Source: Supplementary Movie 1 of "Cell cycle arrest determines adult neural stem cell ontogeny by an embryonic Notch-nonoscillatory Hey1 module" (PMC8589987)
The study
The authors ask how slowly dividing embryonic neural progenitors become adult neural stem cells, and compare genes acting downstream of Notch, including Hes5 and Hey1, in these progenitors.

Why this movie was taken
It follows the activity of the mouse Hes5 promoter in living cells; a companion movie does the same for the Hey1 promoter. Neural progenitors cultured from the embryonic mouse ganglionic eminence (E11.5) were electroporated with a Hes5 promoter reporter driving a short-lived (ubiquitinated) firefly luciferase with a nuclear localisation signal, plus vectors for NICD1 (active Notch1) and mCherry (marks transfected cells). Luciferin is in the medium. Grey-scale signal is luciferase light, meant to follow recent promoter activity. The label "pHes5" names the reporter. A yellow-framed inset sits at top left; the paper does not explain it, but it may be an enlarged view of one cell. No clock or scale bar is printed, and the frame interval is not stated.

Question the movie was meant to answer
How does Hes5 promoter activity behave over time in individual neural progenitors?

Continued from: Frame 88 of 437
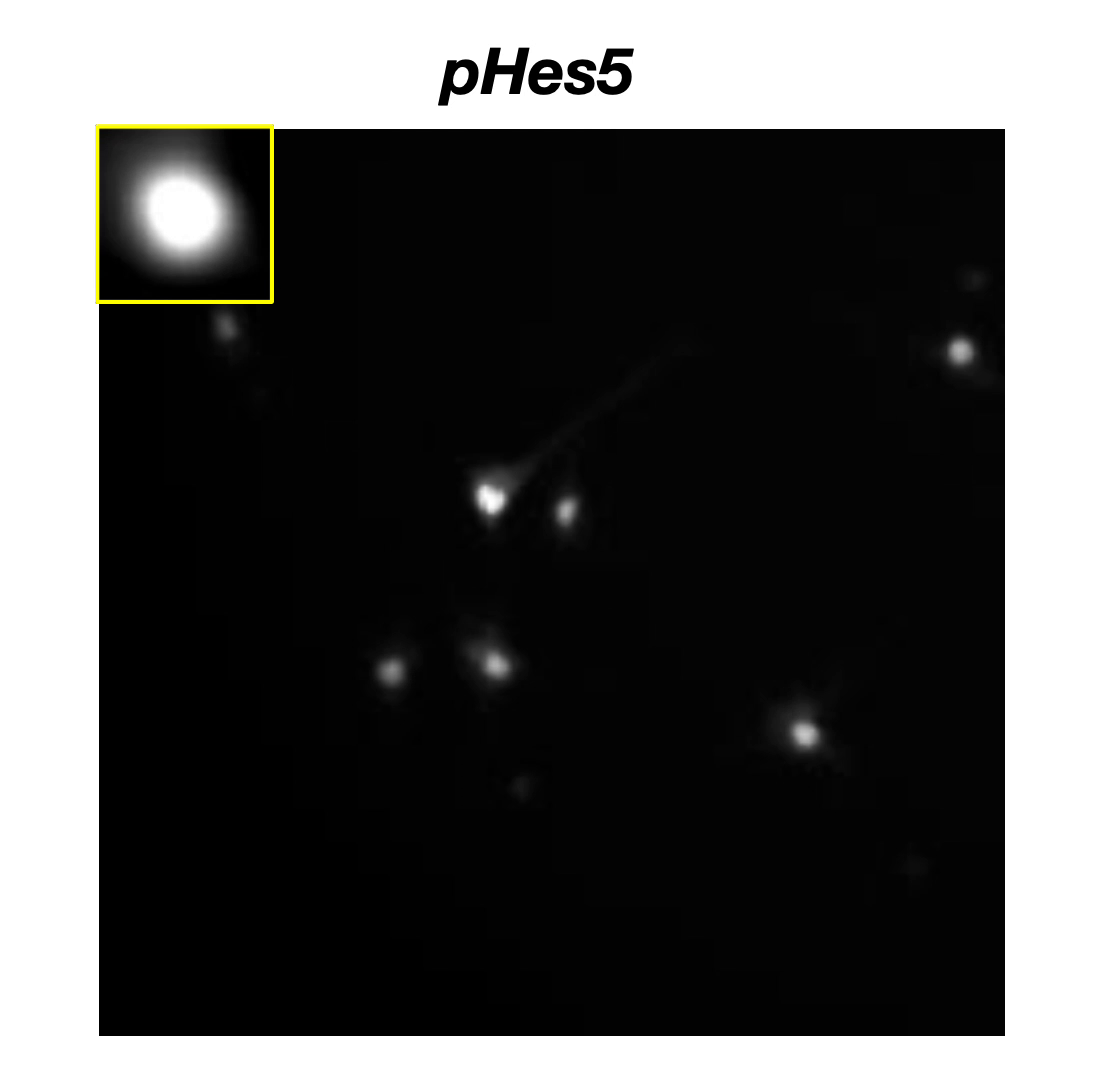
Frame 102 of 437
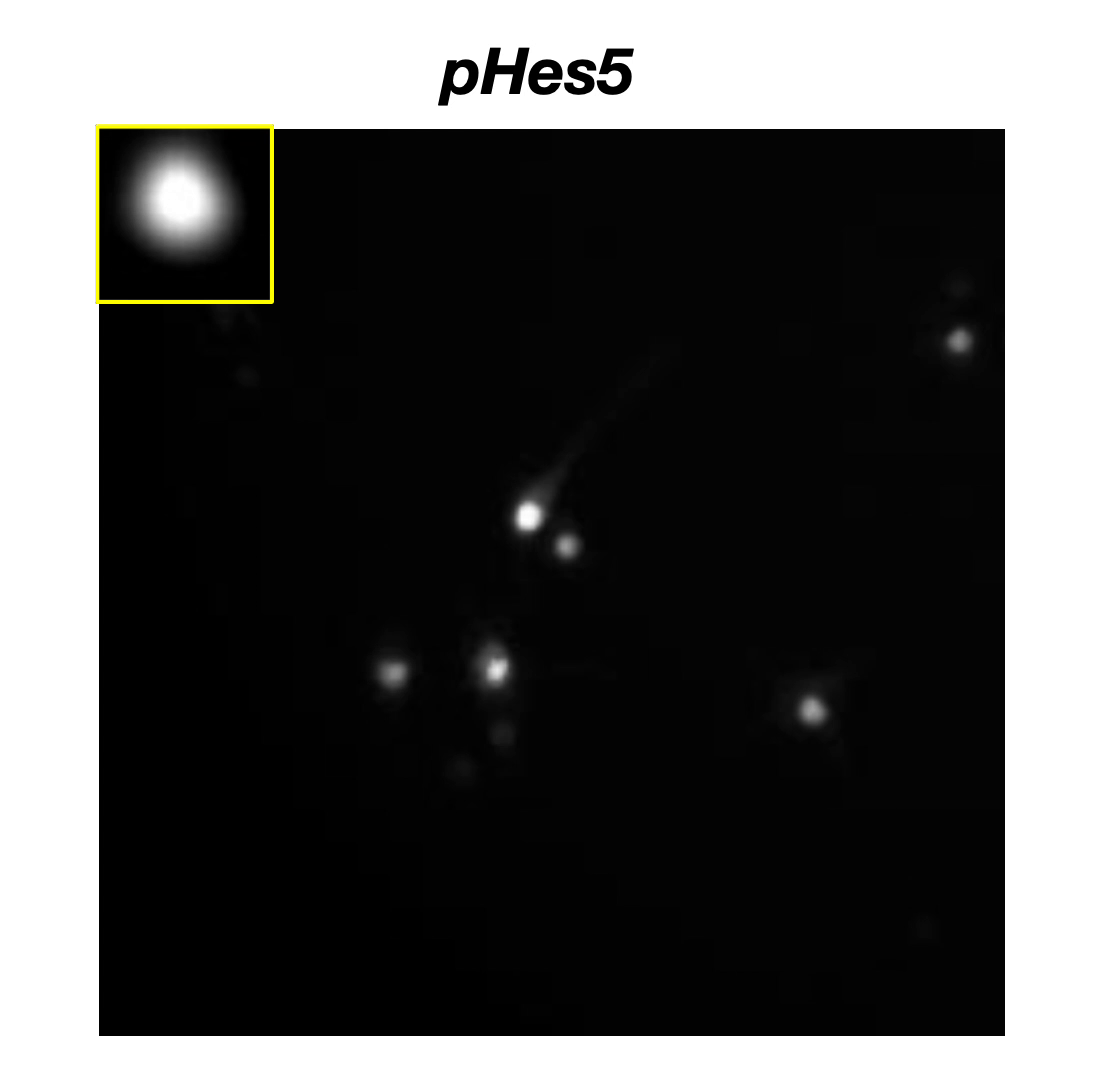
The inset-matched progenitor's Hes5 promoter has passed a third rebound peak: its light stays high from about frames 90 to 95, then falls steadily until the inset's saturated core is small again. Frame 95 spreads its light into two lobes without separation, so movement blurs the exact peak, but the later decline occurs while the soma is compact. Another rise and fall strengthens the case for repeated pulses, probably from Hes5 self-repression with rapid luciferase loss.

The faint cell below the lower trio may have divided: its spot elongates by frame 97, and by frame 100 two weak spots lie either side of that position, still separate at frame 102. A second dim cell becoming detectable remains possible.

The process-bearing progenitor stays bright as its soma becomes compact and approaches its dimming neighbour. The right-hand trio cell brightens while the upper-right cell dims, so output remains unsynchronised. The upper-left cell fades partly because it slips behind the inset.

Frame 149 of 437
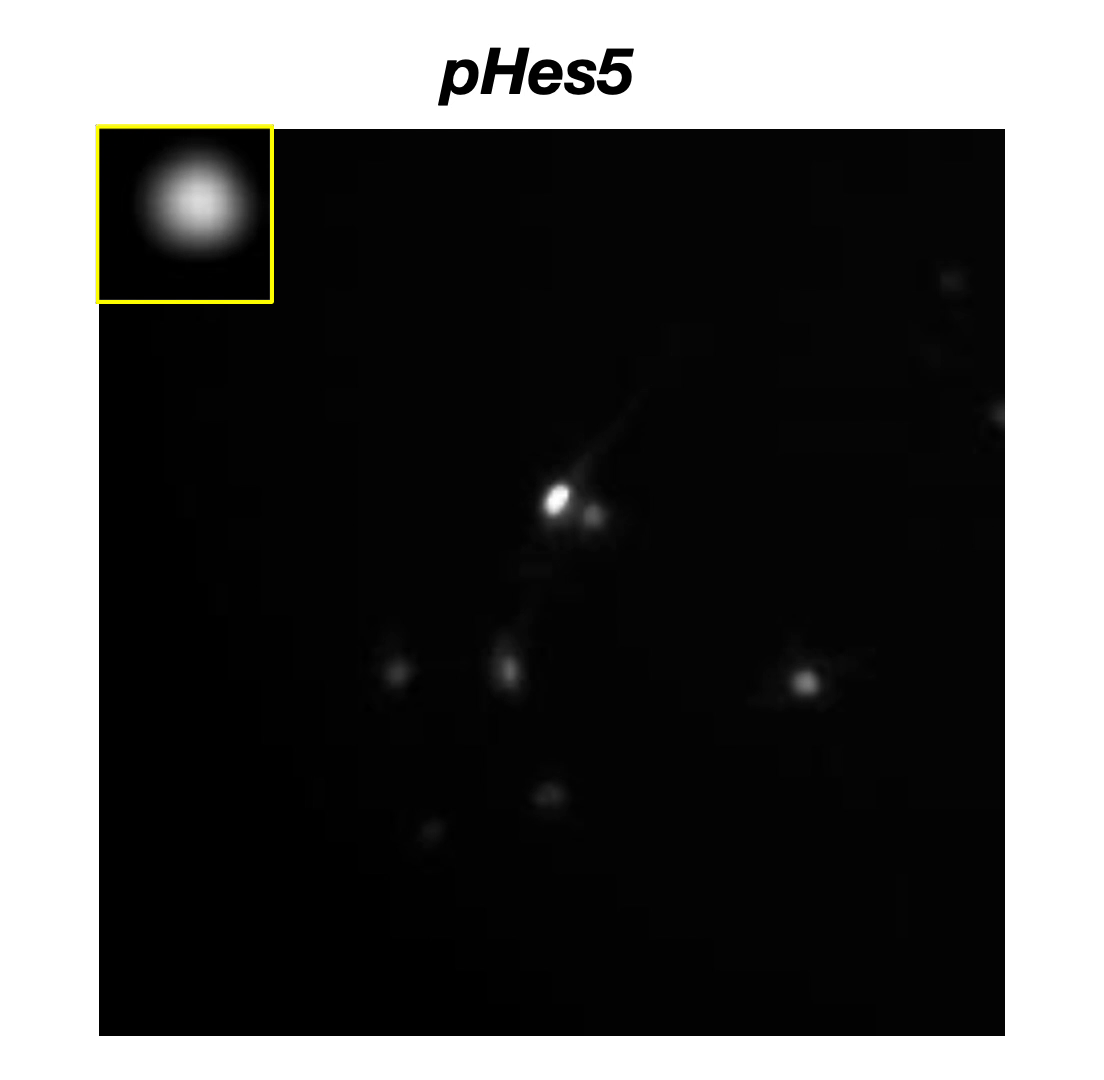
The inset-matched progenitor's Hes5 promoter fires a fourth pulse: its reporter light rises after frame 104, is highest near frame 114, and falls to a low near frame 129. That trough comes about 25 frames after the one near frame 104, close to the earlier spacing, so the case for a fairly regular oscillation grows, probably driven by Hes5 self-repression. The next rise peaks near frame 141 at about the same spacing but reaches only about three quarters of the previous peak, and the light is falling again by frame 149.

Several other cells also dim. The left trio member loses about 60% of its light smoothly, the compact neighbour fades, and the right trio member falls too, but with a rebound of its own near frame 135. Falling NICD1 or luciferin could contribute. The process-bearing progenitor, however, stays saturated; its dark centre at frame 133 is probably detection overflow. Its soma reverses back toward its long process.

The two faint lower cells move apart, compatible with sisters or unrelated cells. The upper-right cell migrates to the field's edge, so its light loss is not promoter shutdown.

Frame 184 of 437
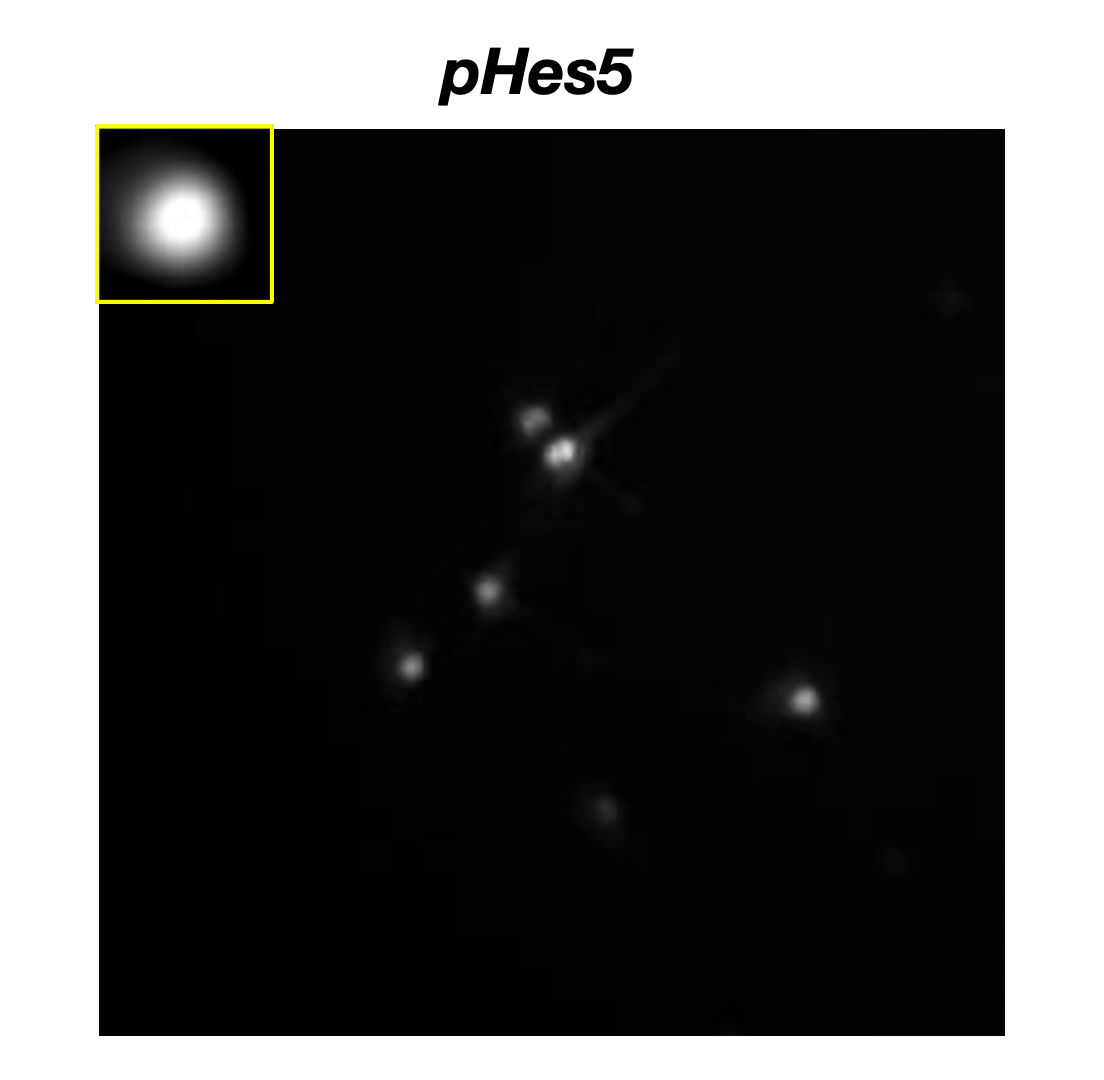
The inset-matched progenitor's Hes5 promoter recovers from its weak phase in two steps: its reporter light is lowest near frames 155 to 157, climbs to an intermediate level by about frame 169, holds there to frame 181, then jumps by about a quarter within three frames, with the inset saturating again by frame 184. The new trough follows the one near frame 129 by about 26 frames, so pulse height varies more than timing. The jump occurs while the soma stays compact and the left trio member barely changes, so a field-wide gain in light is unlikely; a cell-specific refocus could still contribute.

The left trio member more than doubles its light over this interval, and the right member pulses, with a high near frame 164 and a low near frame 181, making steady loss of luciferin or NICD1 a poor explanation for the earlier dimming. The process-bearing progenitor weakens late, though its two-lobed soma suggests movement spreads some light.

The compact neighbour migrates past that cell, becoming lobed as it moves without separating. The right trio member shows a process ahead of its soma around frames 158 to 167; the soma then advances, consistent with nuclear translocation. The left of the two faint lower cells becomes barely detectable, while its possible sister persists.

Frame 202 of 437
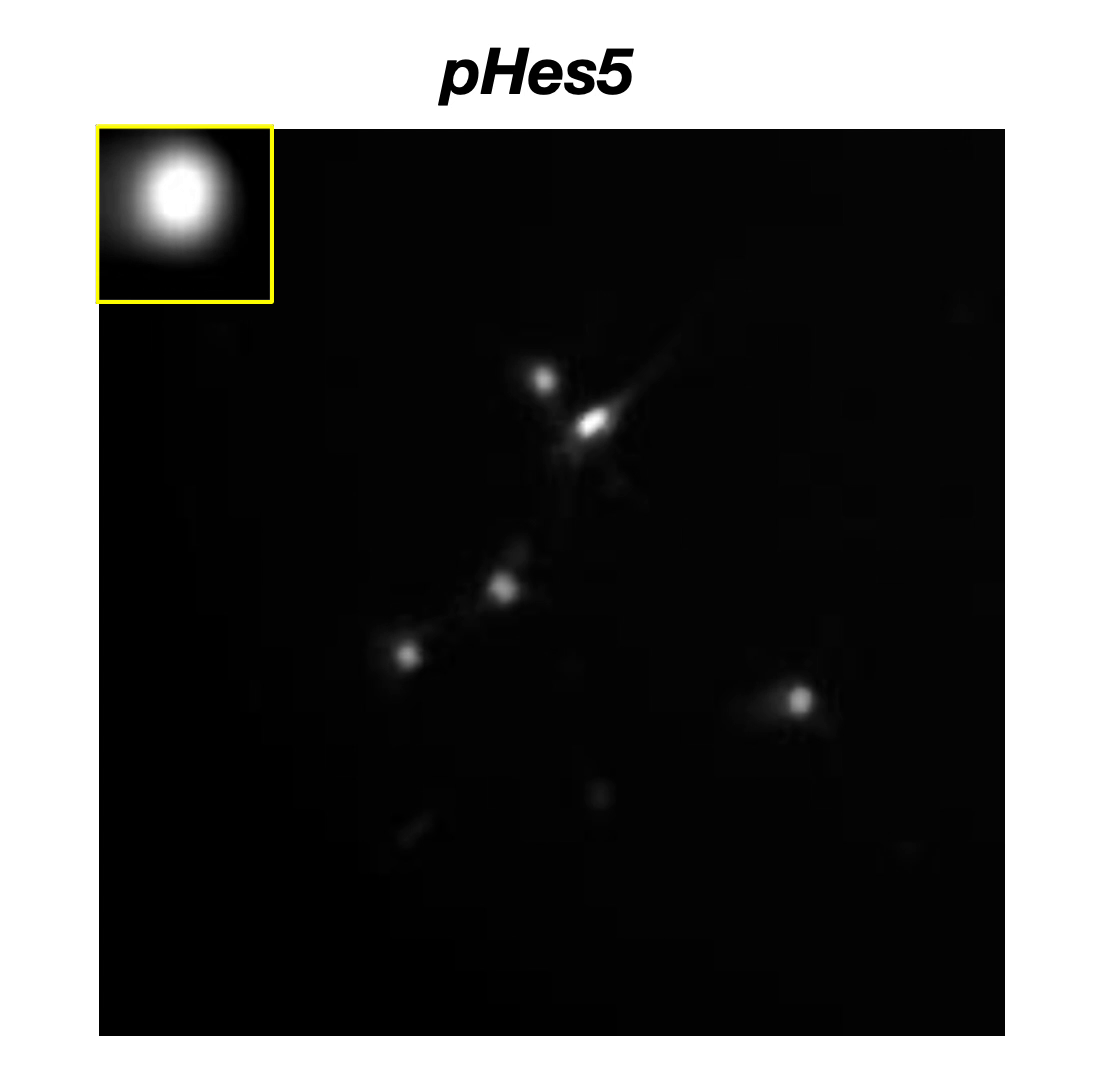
The inset-matched progenitor holds its Hes5 promoter output high instead of falling again. Its reporter light rises a little further by about frame 193 and then varies by only a few percent to frame 202. The cell's spot in the main view is not saturated, so a pulse of the earlier size could not be hidden. More than 40 frames have passed since the low near frames 155 to 157, longer than the earlier spacing of about 25 to 32 frames, so the cell has skipped a decline. Repression may be delayed or weaker in this cycle. The inset's side halo still matches the cell's process.

The right trio member instead keeps pulsing: its light rises by more than a third to a high near frame 194. It also shows a process on its upper side.

The process-bearing progenitor brightens as its two-lobed soma becomes compact, then slides back along its long process, elongating in that direction. Its compact neighbour also regains one bright body as it moves away, so spread light probably explains much of both earlier dimmings, and neither divided.

The persistent faint lower cell weakens, while a faint elongated cell becomes clearer below the trio, probably the lost one re-expressing or refocusing.

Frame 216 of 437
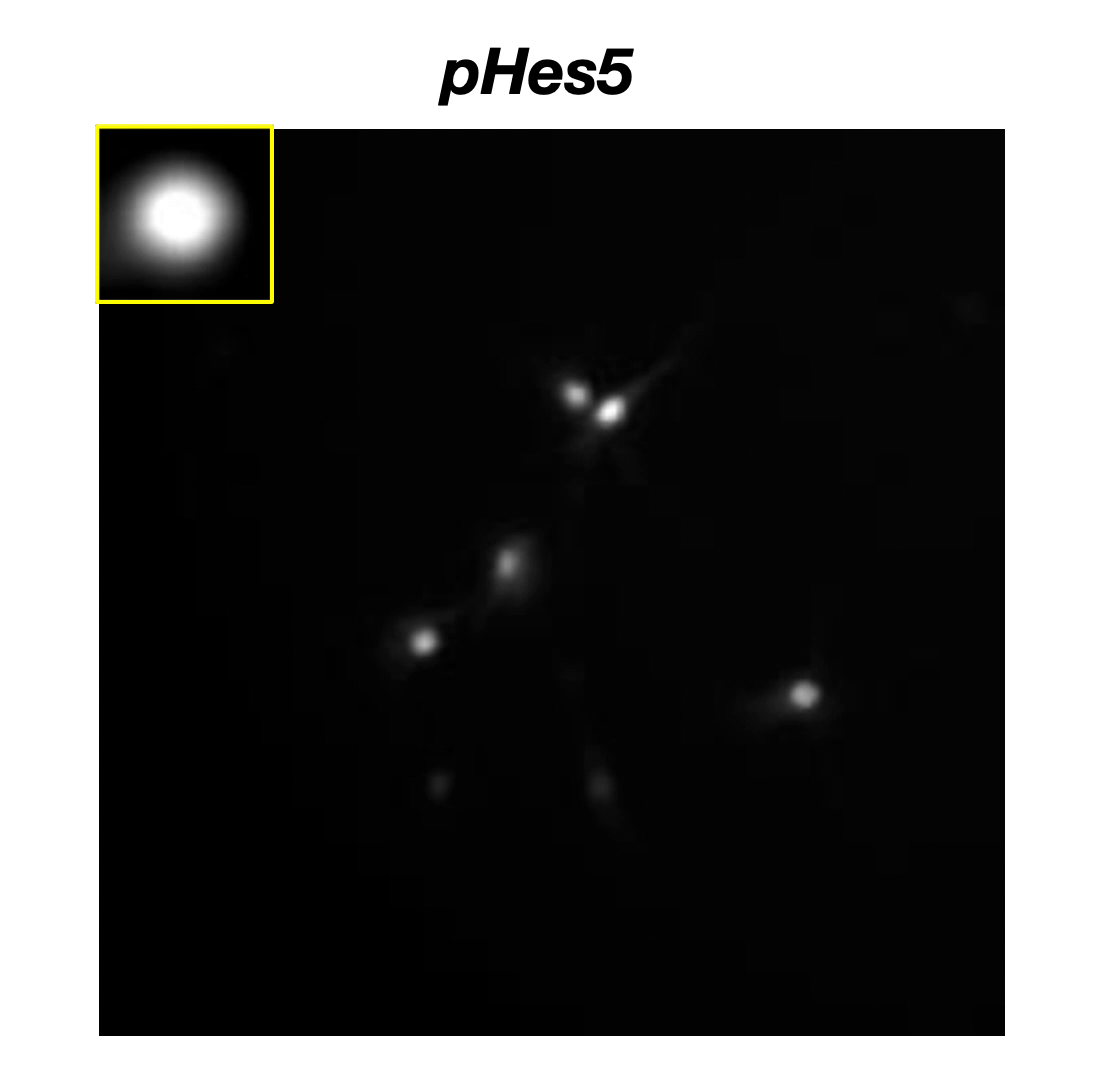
The inset-matched progenitor keeps its Hes5 promoter output on a plateau: the inset stays broadly saturated, and the cell's spot in the main view, which is not saturated, shows no clear dip either. About 60 frames now separate this plateau from the low near frames 155 to 157, so the earlier rhythm of about 25 to 32 frames has lapsed. Hes5 self-repression may be weaker now, or offset by strong NICD1 drive, but light cannot distinguish these, and small pulses could be hidden in the noise.

The right trio member's soma advances toward the process it showed on its upper side, again consistent with nuclear translocation. Its light falls to a low near frame 210 and is recovering by frame 216. The light also broadens, but the fall remains when the spread light is counted, so reduced promoter output is likely. The left member moves the same way and brightens while compact, making increased promoter output plausible.

The compact neighbour reverses and closes on the process-bearing cell, without either changing output clearly. The persistent faint lower cell now reveals thin processes at both ends, while the other migrates toward the trio.

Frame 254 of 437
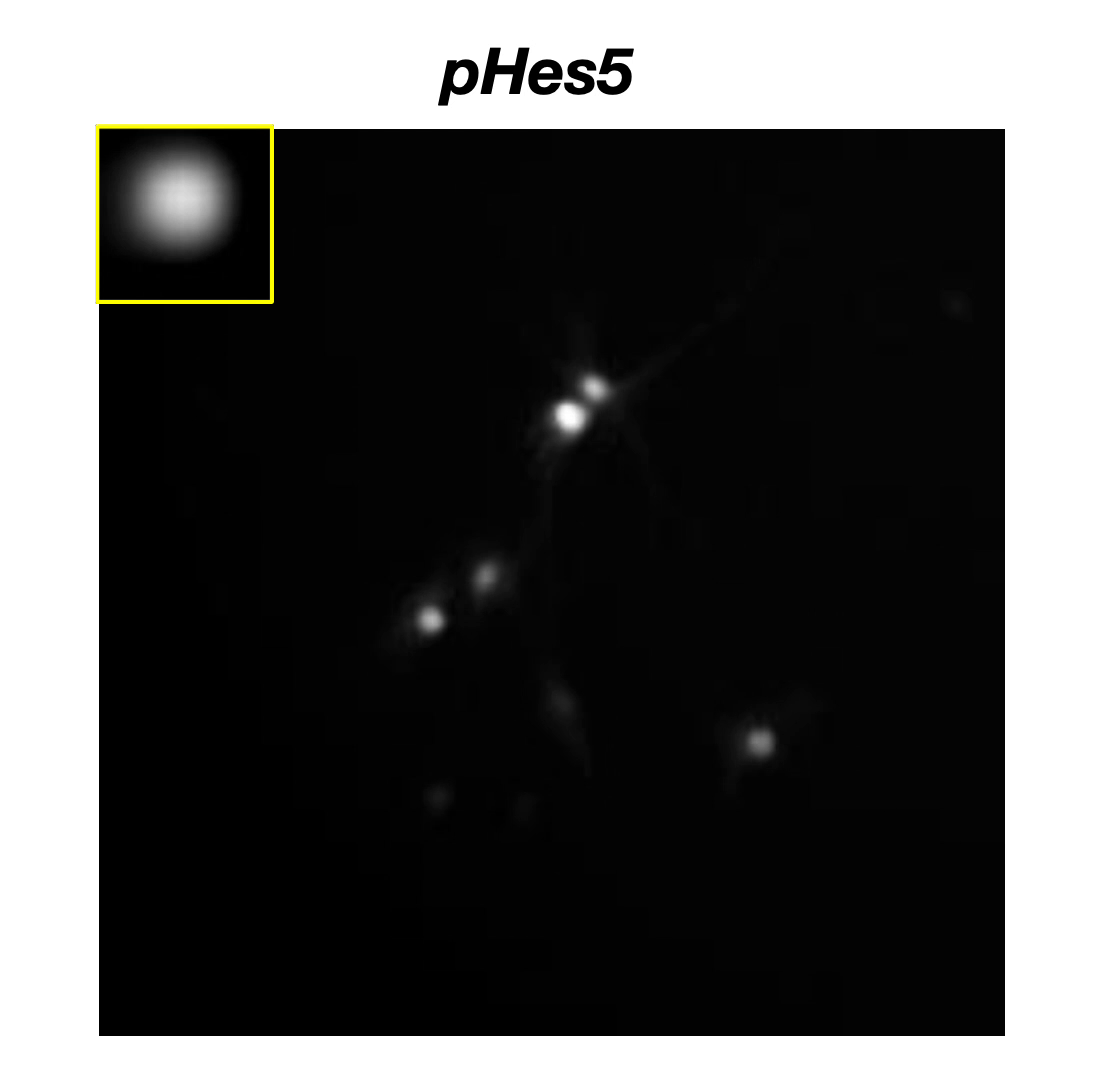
The inset-matched progenitor's Hes5 promoter leaves its plateau and begins pulsing again. Its reporter light falls by more than a third from about frame 216 to a low around frames 226 to 229, rebounds to a peak near frame 243, then declines again by frame 254. The soma elongates near frame 235, but total light is already rising by then, and the low comes while the cell is compact, so reshaping does not make the dip. Resumed pulses suggest that Hes5 self-repression had weakened or been masked rather than been lost.

The process-bearing progenitor stays intensely bright while a thick leading process forms opposite its long trailing one; its soma then moves into it, as in nuclear translocation. It swaps sides with its compact neighbour, whose light dips near frame 229 and recovers.

The right trio member peaks near frame 223, then loses more than half its light by frame 238 as the left member recovers, so output remains unsynchronised. The faint bipolar cell migrates along its own axis and weakens, while another very faint cell moves past it and comes to lie below.

